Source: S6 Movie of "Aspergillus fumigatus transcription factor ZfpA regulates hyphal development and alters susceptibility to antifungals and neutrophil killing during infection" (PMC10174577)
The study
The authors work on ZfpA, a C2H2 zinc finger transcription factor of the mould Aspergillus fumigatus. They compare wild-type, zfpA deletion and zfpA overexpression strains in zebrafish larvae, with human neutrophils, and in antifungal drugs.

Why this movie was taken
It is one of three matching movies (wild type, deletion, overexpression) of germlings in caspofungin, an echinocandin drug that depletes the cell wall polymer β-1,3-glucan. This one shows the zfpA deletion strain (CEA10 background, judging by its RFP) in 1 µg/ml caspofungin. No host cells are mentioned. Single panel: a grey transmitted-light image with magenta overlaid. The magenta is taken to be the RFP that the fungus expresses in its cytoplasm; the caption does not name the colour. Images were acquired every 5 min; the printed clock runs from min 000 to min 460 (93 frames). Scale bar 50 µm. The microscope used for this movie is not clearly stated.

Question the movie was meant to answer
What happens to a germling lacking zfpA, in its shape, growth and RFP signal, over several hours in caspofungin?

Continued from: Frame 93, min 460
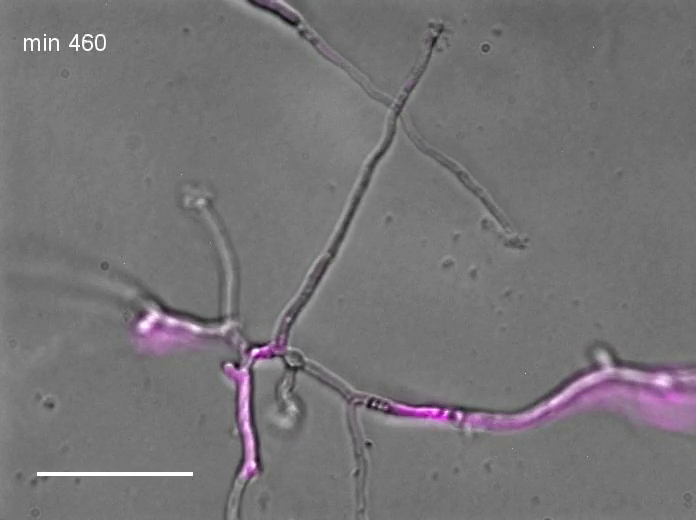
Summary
An *A. fumigatus* germling grows by adding soft new wall at its tips. Turgor pushes that wall outward, and glucan and chitin stiffen it. Caspofungin blocks glucan synthesis, so tips should be the weak points. Septa divide older hyphae and can be plugged after injury.

This ΔzfpA germling grew from one germ tube (min 000) to two poles (by min 025), then branched from about min 85. Extension accelerated from roughly 0.2 to 0.7-0.9 µm/min by min 245-275, with narrow tubes and retained RFP. Between min 350 and 355 one branch and a neighbouring hypha ruptured at their apices. By min 385 most compartments in view had emptied one or two at a time, at sharp boundaries that suggest plugged septa. The survivors' RFP rose through min 425 and they pushed out new projections. Some internal seals then apparently failed (min 445-460), shifting cytoplasm into dead hyphae or losing it. At min 460 a few compartments, including the inner bend branch and outer second tube, still held RFP.

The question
A germling lacking ZfpA first grows and branches for 350 min by the clock in 1 µg/ml caspofungin, keeping tubular shape and RFP (min 000, 180, 300). It then lyses: apices burst, granular contents escape, and RFP vanishes compartment by compartment, leaving thin ghosts (min 355-385). Survivors keep RFP and form small projections (min 385-460).

The movie answers the descriptive question clearly for one germling, although some tips leave the field or focus. All three matching movies jump between min 280 and 285, so roughly 30 min probably went unrecorded there. In the wild-type movie an apex already bursts between min 260 and 265, and its second tube grows at about 0.2 µm/min over min 145-245, against nearly 0.6 here. The overexpression germling stays compact, branches and does not lyse by min 460. Lysis in caspofungin is therefore not specific to losing ZfpA, and this pair does not show earlier lysis in the deletion strain. Other work finds the deletion more sensitive and overexpression protective (PMC11069582). One germling per strain, no untreated control and no wall measurement leave ZfpA's effect size open.

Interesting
1. Damage stopped at sharp internal boundaries, some of which leaked later. Plugged septa probably decide which compartments survive, as reported for echinocandins (PMC11069582). I am fairly confident of barriers, less so of their identity. Calcofluor staining, tagged HexA (the Woronin body protein) and a ΔhexA ΔzfpA strain would test this.

2. Several apices burst without visible swelling, after hours of faster growth. Extension may outrun wall reinforcement, or glucan may fall below a threshold; the slower wild-type tips, which also burst, argue that speed is not required. This is tentative: the first two ruptures fell in the same five minutes, so a shared disturbance is possible. Osmotic support, varied growth rate and faster imaging with chitin staining could separate these.

3. Survivors budded after their neighbours died, and dead hyphae were re-entered at two speeds. The neighbour's filled end crept about 5 µm down its dead shaft over 40 min, which looks like regrowth inside the old wall, whereas RFP filled about 20 µm of the dead second tube within 5 min, which looks like pressure-driven extrusion (fairly sure). Budding suggests restored polarity (moderately sure). Membrane and nuclear markers, a viability dye and drug washout would show whether either yields lasting regrowth.

